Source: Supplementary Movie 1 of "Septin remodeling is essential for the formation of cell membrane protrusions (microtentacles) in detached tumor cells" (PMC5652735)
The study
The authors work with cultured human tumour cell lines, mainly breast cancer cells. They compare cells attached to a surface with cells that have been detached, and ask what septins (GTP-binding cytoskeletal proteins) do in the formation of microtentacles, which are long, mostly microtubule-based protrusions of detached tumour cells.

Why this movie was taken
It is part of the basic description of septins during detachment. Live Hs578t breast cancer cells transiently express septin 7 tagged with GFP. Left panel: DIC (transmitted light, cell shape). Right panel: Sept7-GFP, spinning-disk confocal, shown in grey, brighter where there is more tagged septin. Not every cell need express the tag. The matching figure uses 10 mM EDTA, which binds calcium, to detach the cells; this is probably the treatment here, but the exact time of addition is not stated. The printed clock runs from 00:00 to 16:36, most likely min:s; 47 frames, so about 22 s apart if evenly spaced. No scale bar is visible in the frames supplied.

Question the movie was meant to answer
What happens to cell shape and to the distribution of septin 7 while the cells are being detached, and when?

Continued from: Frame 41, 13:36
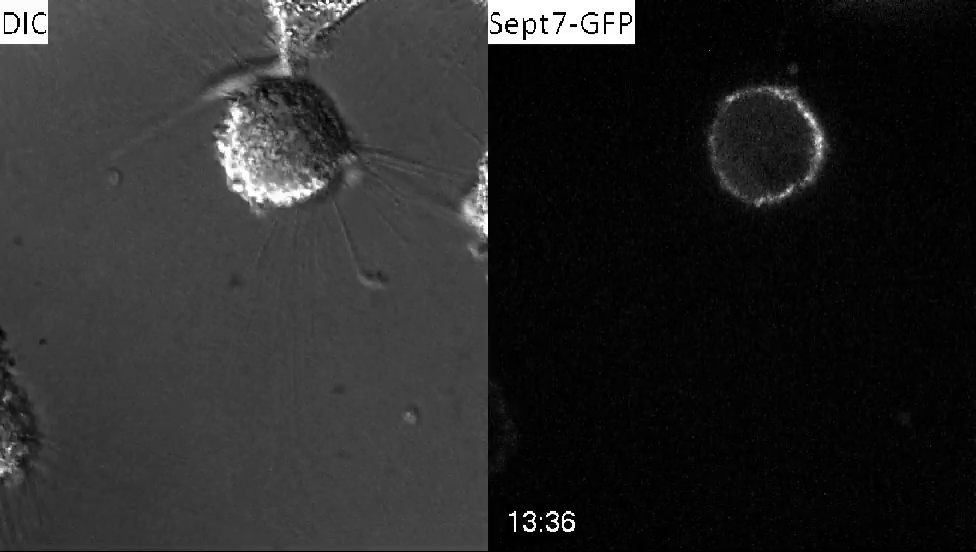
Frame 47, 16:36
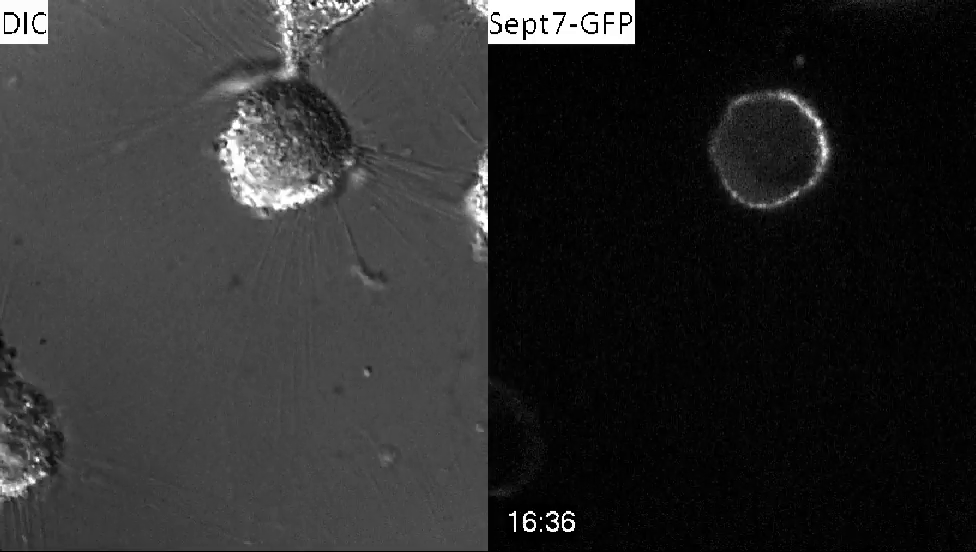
The tracked cell ends the movie rounded but still anchored, with septin 7 in its cortical shell. The Sept7-GFP outline barely changes in size over three minutes. Its side toward the tethered neighbour looks smoother and more continuous and ends almost three times as bright as the opposite side, which stays faint and slightly flattened. Clusters may be merging or spreading, but a small change in the confocal section could look similar.

The granule-rich neighbour that rounded up and withdrew across the open substrate early on now moves steadily back, and a faint curved Sept7-GFP rim travels with its edge. It expresses less tag, so the cortical pattern is not unique to the brightly labelled cell. Its body is perhaps being drawn toward anchors that still hold as other sides retract.

The septin dot beyond the shell separates further from it, favouring the link or the cell above as its location. Straight fibres and the old-corner strand remain, so full detachment is not reached, and no free microtentacles are evident.

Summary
Spread Hs578t cells hold their shape by balancing actomyosin tension against adhesion. At 00:00 the tracked cell is thin and flat, with Sept7-GFP in long fibres resembling the stress-fibre pattern, though actin is unlabelled. Little changes for about a minute. Retraction starts between 01:05 and 01:24, as straight fibres give way to wavy pieces. It accelerates after 01:43, and by 02:07 the cell has collapsed inward over a footprint of retraction fibres, its surface ridged and its septin mostly in patches, curls and dots. EDTA, the probable treatment, would weaken integrins and cadherins, letting tension drive this collapse. Lost adhesion may also raise contractility, as in HeLa cells [PMC10165398].

From about 02:29 rounding slows, and septin lines the raised edges. The lining turns beaded around 03:00, then becomes a nearly closed cortical shell by 03:52. The shell shrinks and becomes almost circular by 06:39, and its size then changes little to 16:36. From about 09:38 one side of it fades while that margin grows knobs. Thin fibres and a cell–cell link still hold, so the cell rounds without fully detaching.

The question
The cell changes from flat to rounded, and septin 7 from a filament network to a cortical shell. Most shape loss occurs between 01:24 and 02:29. Fibres lose order from 01:24 to 02:07, and the shell forms between 02:29 and 03:52, after the fastest collapse.

The movie answers clearly for the overall sequence (00:00, 02:07, 05:00, 16:36), but only partly for mechanism. One confocal plane through a thickening cell cannot separate disassembly, filament transport and recruitment from the cytosol. The time of EDTA addition is unmarked, so the initial minute is not a reliable lag. Only one cell is followed brightly, though a faintly labelled neighbour also ends with a septin rim. In the paper's Supplementary Movie 4, tagged septin 7 in other Hs578t cells also goes from fibres to a peripheral outline, but more slowly. Full detachment is not seen, and no free microtentacles are evident.

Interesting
1. Septin passes through hooks and small ring-like curls around 02:07, before forming the shell. Filaments may curl when stress-fibre tension is lost, as septin 2 does when actin is disrupted [PMC535351], then be reused at the cortex. I am moderately sure of the curls, but unsure of reuse. Fast z-stacks with labelled actin and photoconvertible septin 7 could trace them; blebbistatin would test tension.

2. The shell becomes lopsided. The side facing the still-tethered neighbour is modestly brighter from 05:00 and keeps its brightness from 06:39, while the opposite rim halves, mostly between 09:38 and 11:08, as knobs appear there. Septin may leave cortex that is folding or blebbing, or anchors may stabilise the other side; tilt could contribute. I am sure of the asymmetry, but not its cause. Cutting the fibres by laser while imaging septin and a membrane marker in 3D would test this.

3. Retraction fibres and surface knobs show no distinct septin, while a dot lies beyond the shell near the link to the cell above. Septin may be excluded from thin protrusions but kept in larger links. Confidence is low, because weak signal could be missed. Endogenous tagging, imaging at the fibre plane and labelled actin and microtubules would help.

